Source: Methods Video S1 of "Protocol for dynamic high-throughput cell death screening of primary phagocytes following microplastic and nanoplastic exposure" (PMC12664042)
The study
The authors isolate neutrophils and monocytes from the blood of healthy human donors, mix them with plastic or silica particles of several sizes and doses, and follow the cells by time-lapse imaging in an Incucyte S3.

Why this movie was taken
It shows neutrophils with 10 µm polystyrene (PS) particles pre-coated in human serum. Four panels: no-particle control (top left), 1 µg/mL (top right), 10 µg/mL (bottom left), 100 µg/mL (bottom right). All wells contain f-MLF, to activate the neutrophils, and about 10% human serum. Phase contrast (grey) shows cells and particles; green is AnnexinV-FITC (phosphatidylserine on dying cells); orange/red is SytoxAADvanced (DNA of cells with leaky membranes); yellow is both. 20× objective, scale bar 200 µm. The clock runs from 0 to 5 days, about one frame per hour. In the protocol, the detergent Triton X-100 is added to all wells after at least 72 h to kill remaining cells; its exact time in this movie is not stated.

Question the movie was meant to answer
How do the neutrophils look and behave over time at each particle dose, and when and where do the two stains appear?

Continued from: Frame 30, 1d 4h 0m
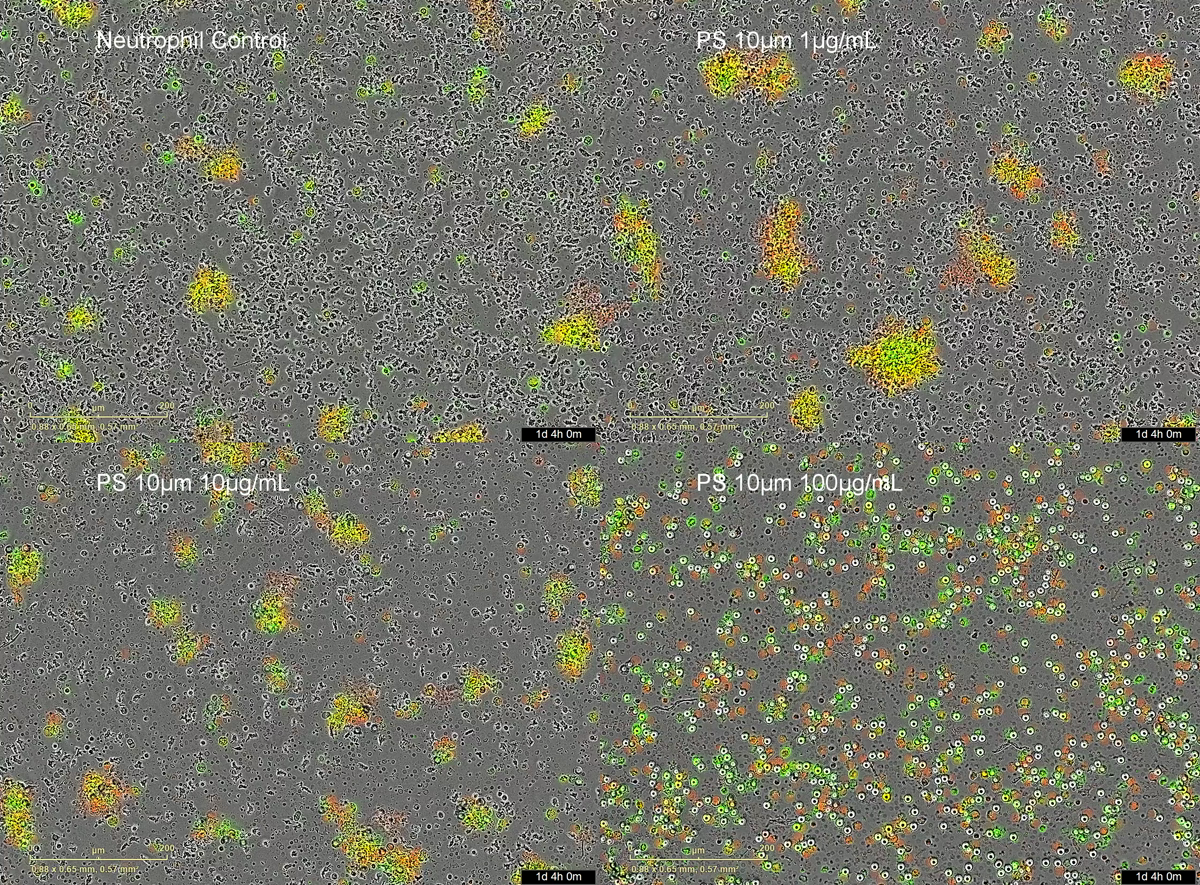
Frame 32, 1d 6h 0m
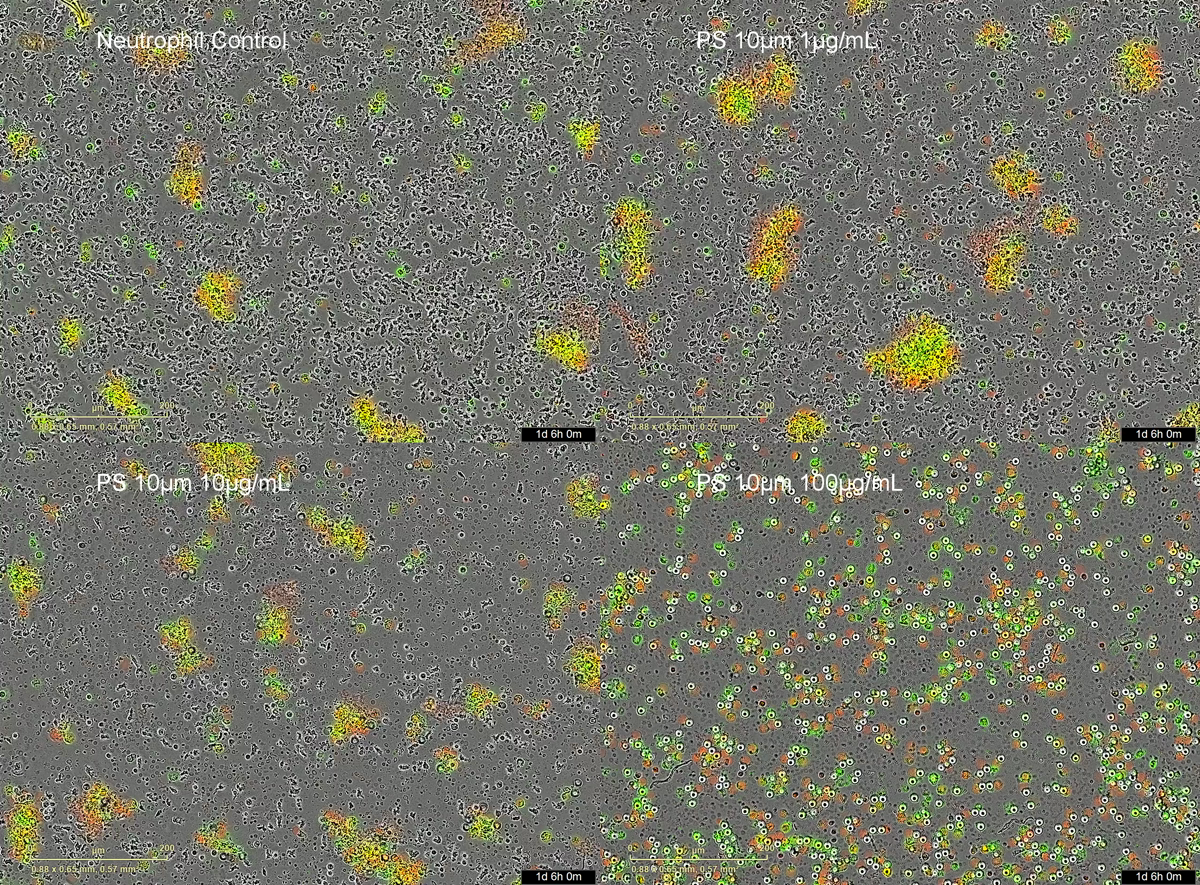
Surviving neutrophils at 10 µg/mL still appear able to consolidate their dead. Two neighbouring pairs of double-positive clumps, loosely apart or just touching at 28 h, are each drawn into one elongated body by 30 h. This revises the impression of slow change there, although sticky chromatin could help bind pieces once they touch.

In the control, a compact clump swings from one side of its Sytox-rich fringe to the other by 29 h, then lines up below it. Near the lower edge, two clumps converge and apparently join into one elongated mass. Such turning and convergence fit local traction.

At 1 µg/mL, a Sytox-rich, AnnexinV-poor strand roughly 100 µm long now lies detached below the clump near the left edge. It is probably drawn-out DNA or membrane-poor remnants; NET release is not established. The upper two-lobed clump tilts, but its lobes stay joined.

Most control and 1 µg/mL neutrophils remain unstained, and the 100 µg/mL remains shift only as a block.

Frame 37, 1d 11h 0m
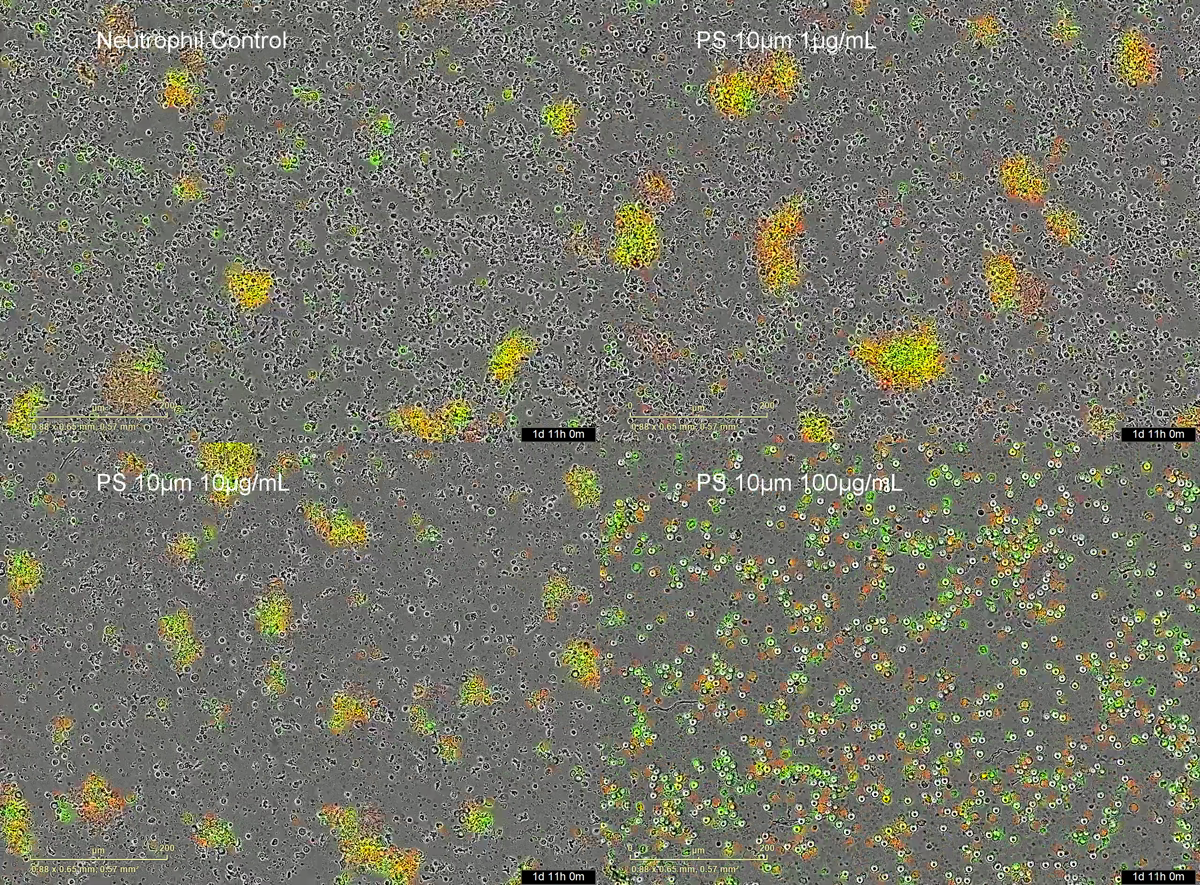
Living neutrophils in the control probably still supply most of the traction. One double-positive clump climbs about 140 µm in five hours, another moves left and turns on its axis, and the compact clump between them shifts only about 50 µm. The mass at the lower edge nearly leaves view at 31 h, then returns still elongated and bends into a V by 33 h, so its parts are holding together.

The Sytox-rich, AnnexinV-poor material is the less stable fraction. It leaves the right-hand control clump by 33 h and a compacting clump at 10 µg/mL, and at 1 µg/mL the detached strand loosens into a patch. If this is chromatin, crawling cells may shear it off, or serum DNases may digest it. A broad patch of similar material appears near the control's lower edge at 31 h; its origin is unclear.

The largest 1 µg/mL mass stays put, most 10 µg/mL clumps barely move, and the 100 µg/mL remains shift only as a block. Unstained neutrophils still dominate the control and 1 µg/mL wells at 35 h, with no death wave.

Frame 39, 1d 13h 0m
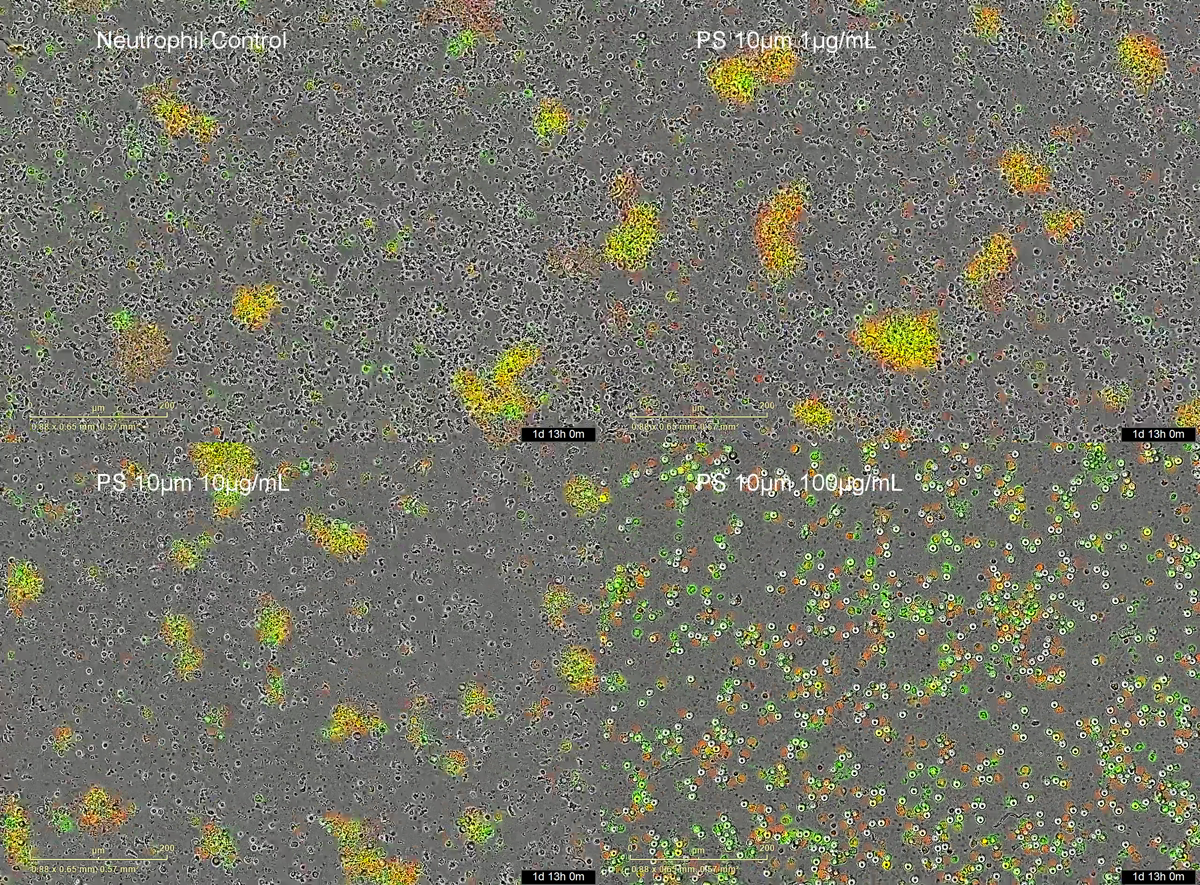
Living neutrophils in the control are probably still consolidating their dead, and two sets of clumps now fuse. The V-shaped double-positive mass at the lower edge moves roughly 80 µm toward the right-hand clump, which turns on its axis. They remain separate at 36 h and form one U-shaped body by 37 h. Near the top, a descending clump and a smaller one rising from below likewise join end to end. Converging paths within one well again favour local traction over drift, with sticky DNA perhaps holding the contacts; earlier separations caution that these joins may not last.

At 1 µg/mL, the largest mass tightens into a smoother wedge, while a neighbour's Sytox-rich, AnnexinV-poor fringe moves from its side to below it. The loosened strand material thins further, consistent with dispersal or digestion. This well also differs from the control in its scattered dead: about 30 small Sytox-positive spots with little AnnexinV lie between the clumps, against about two in the control, so bead exposure may be causing a low, steady loss, although drawn-out debris could add to the count.

At 10 µg/mL, one clump narrows into two lobes but most barely change. The 100 µg/mL remains shift only as a block. Unstained neutrophils still dominate the control and 1 µg/mL wells at 37 h, with no death wave.

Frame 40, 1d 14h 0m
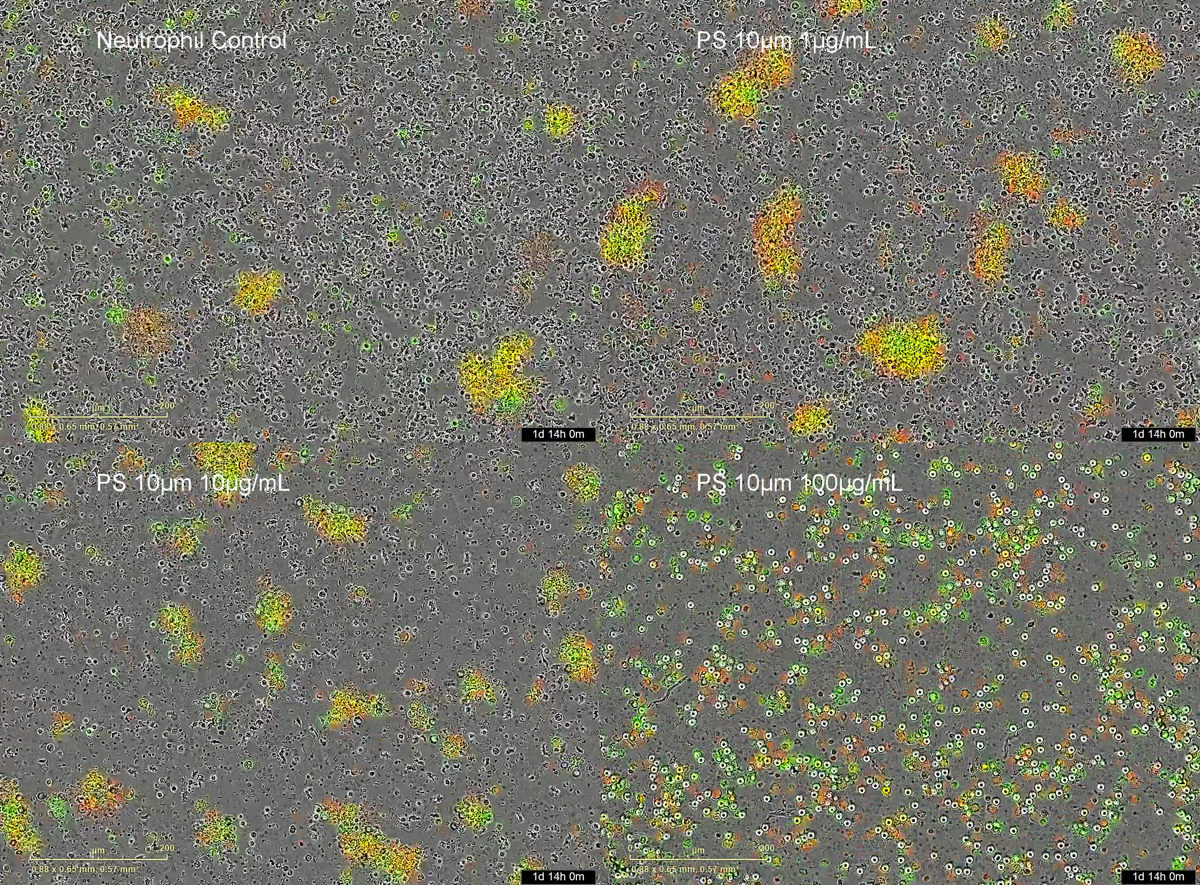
Living neutrophils in the control are probably still compacting their dead, and both joins reported at 37 h last another hour. The U-shaped double-positive mass thickens along its base, so its parts now form one broad body with an arm. The upper, end-to-end pair stays joined and draws together. A compact clump enters at the lower-left edge, while the Sytox-rich material at the top largely leaves view. The faint Sytox-rich patch at the right shifts and thins, consistent with shearing or digestion of exposed chromatin.

At 1 µg/mL, the clump near the left edge becomes continuous with the Sytox-rich, AnnexinV-poor patch above it, and another clump's similar fringe returns from below to its upper end. This loose fraction can therefore be repositioned or regained as well as lost.

At 10 µg/mL, a two-lobed clump fills in at its waist, but most change little. The 100 µg/mL remains shift about 110 µm as an intact block, again a field offset. Most control and 1 µg/mL neutrophils remain unstained at 38 h.

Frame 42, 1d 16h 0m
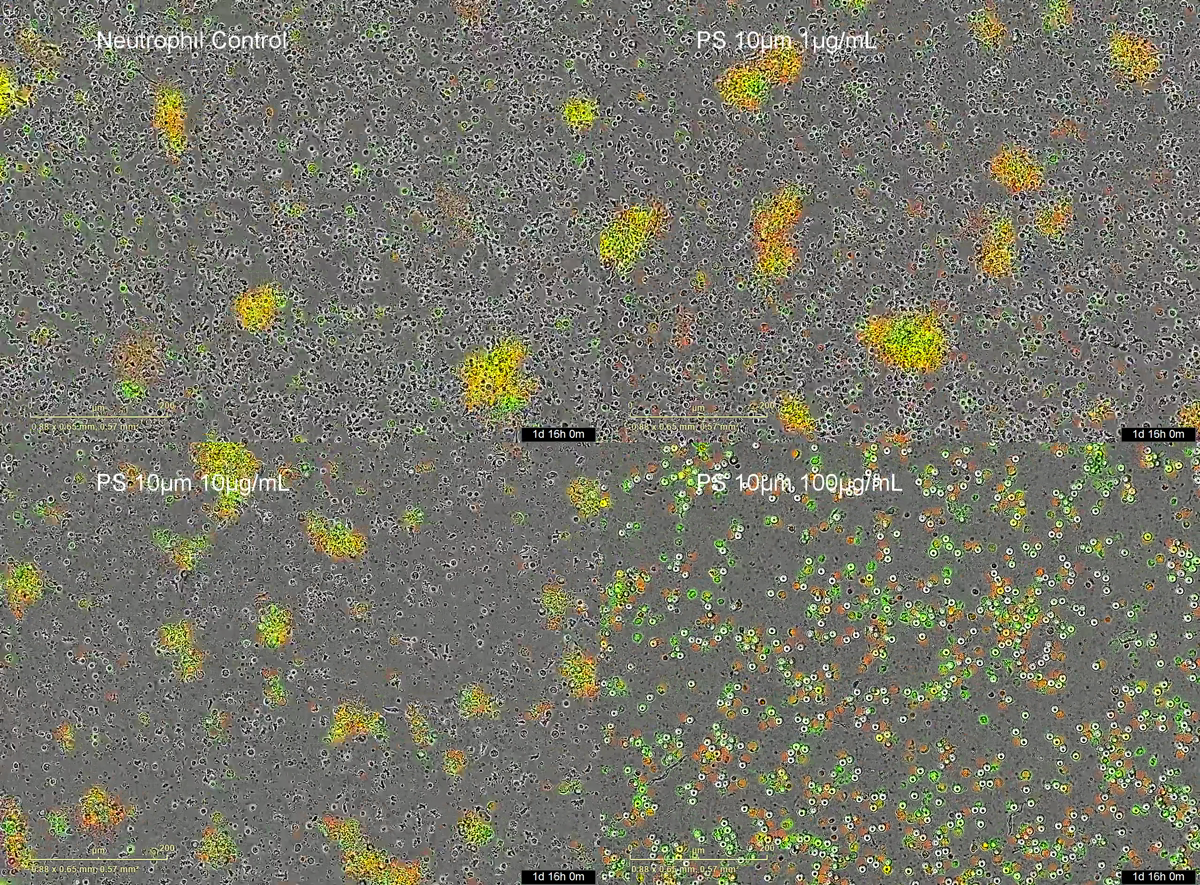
Living neutrophils in the control probably go on packing their dead into denser bodies, and the joins reported at 37 h still hold. The U-shaped double-positive mass fills in its notch and becomes a blocky body, while the upper fused pair swings upright as one short column. A small AnnexinV-rich group travels about 100 µm around the loose Sytox-rich patch, from beside it to beneath it. Because the patch moves much less, this fits local pulling by attached cells rather than drift. The faint Sytox-rich patch at the right shifts and thins further, consistent with exposed chromatin being sheared or digested.

At 1 µg/mL, the Sytox-rich extension of the clump near the left edge swings from its top to its side by 39 h, where it reaches toward a neighbouring patch, and is still attached as a fringe at 40 h. That bridge to the neighbour was brief, but the loose material itself was retained. The tall central clump narrows at its waist, while the largest mass stays put.

Clumps at 10 µg/mL change little, and the 100 µg/mL remains return as a block. Most control and 1 µg/mL neutrophils still exclude both stains at 40 h.

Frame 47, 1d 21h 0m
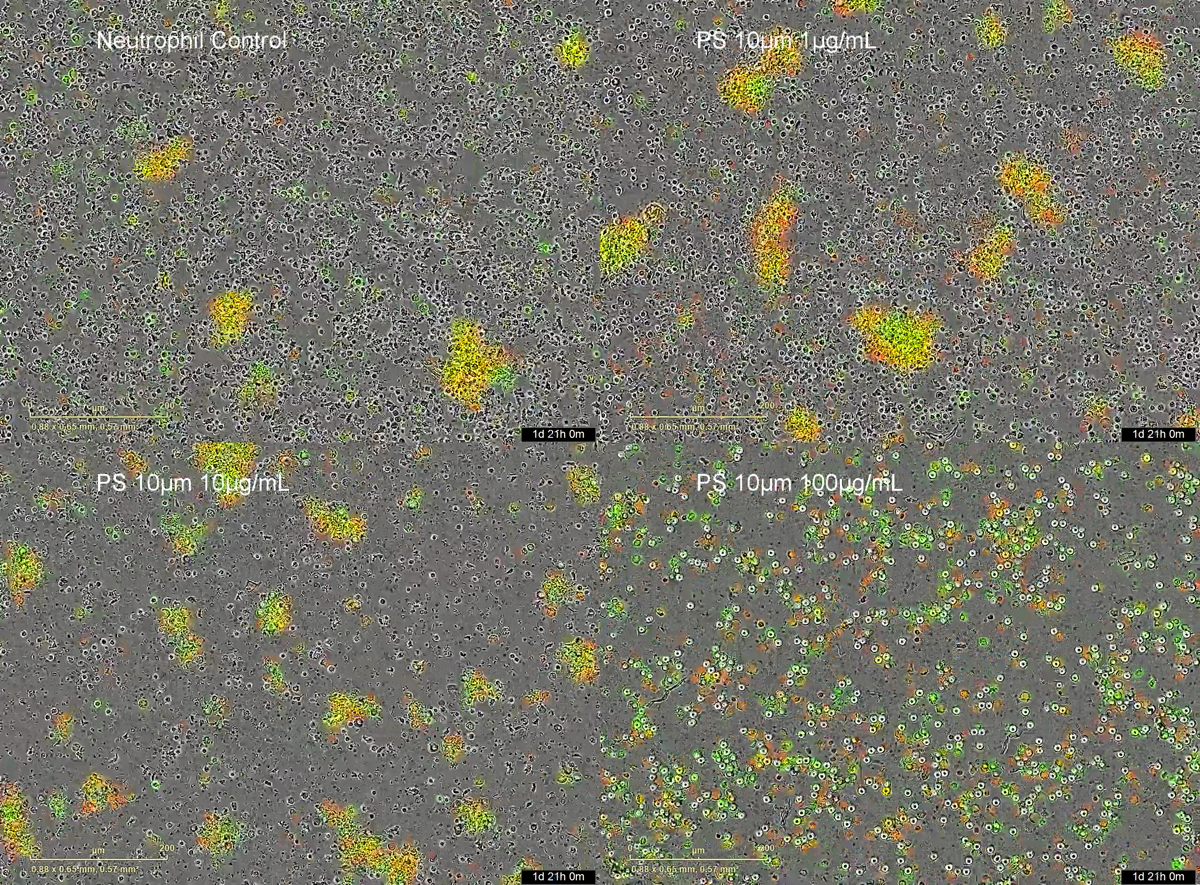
Living neutrophils in the control probably keep turning and repacking their dead. The upper double-positive column swings through horizontal by 42 h and then tilts the opposite way, staying in one piece, while the blocky mass stretches and its AnnexinV-rich flank moves from beneath to its right side. Rotation of single bodies fits uneven pulling by attached cells better than drift.

The loose Sytox-rich patch and its AnnexinV-rich companion mingle by 43 h and travel over 150 µm in all, to lie beneath the compact clump without joining it. On the way most of the Sytox signal is lost, as it is from the faint patch to the right, which is nearly gone. This again suggests that exposed chromatin is being dispersed or digested, though it may partly be hidden or out of focus.

At 1 µg/mL, two right-hand clumps converge and fuse by 44 h, while the central clump's waist fills in. At 10 µg/mL the clumps barely change, and about a tenth of the unstained cells or remnants now hold the same spot for an hour, against about 3–4% in the other two wells, so motility is probably failing there first. The 100 µg/mL remains shift only as a block. Most control and 1 µg/mL neutrophils still exclude both stains at 45 h.

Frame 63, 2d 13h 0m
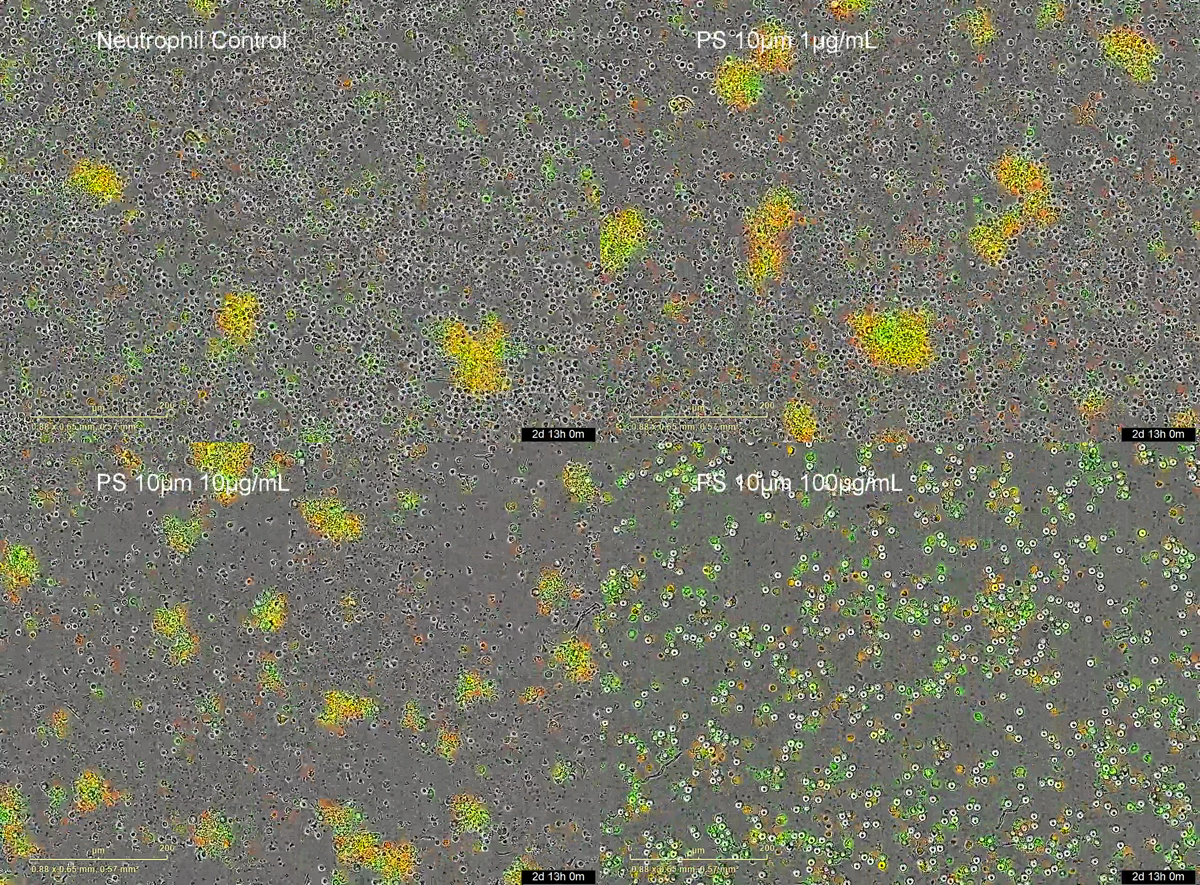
Neutrophils are losing motility in order of bead dose, although most in the control have not yet died. At 10 µg/mL the unstained cells or remnants holding the same spot for an hour reach about 20% by 56 h. At 1 µg/mL they stay near 4% until 50 h, then rise to 16% by 54 h and about 30% by 61–62 h. In the control they stay near 3% until 58 h and reach only about 10% by 62 h. Even the lowest dose may therefore shorten neutrophil function, though each dose is one field and immobile debris contributes. Many unstained cells now look round instead of angular.

The dead-cell clumps slow too. The upper double-positive control clump moves about 100 µm and turns through upright by 50 h, but barely travels after 53 h, while most control cells still shift hourly; their traction may weaken before movement ends. The lower AnnexinV-rich patch disperses or leaves view by 48 h, and the large mass opens a notch and becomes two-armed. Ageing or fading f-MLF stimulation could explain the slowing.

At 1 µg/mL, a lower clump joins the right-hand body by 48 h and stays joined. Clumps at 10 µg/mL barely move.

At 100 µg/mL, Sytox area falls from about 25% to 18% of the field while AnnexinV falls little. DNA degradation or release is plausible; persistent Sytox in other wells argues against general dye bleaching. No abrupt wave of death appears by 61 h.

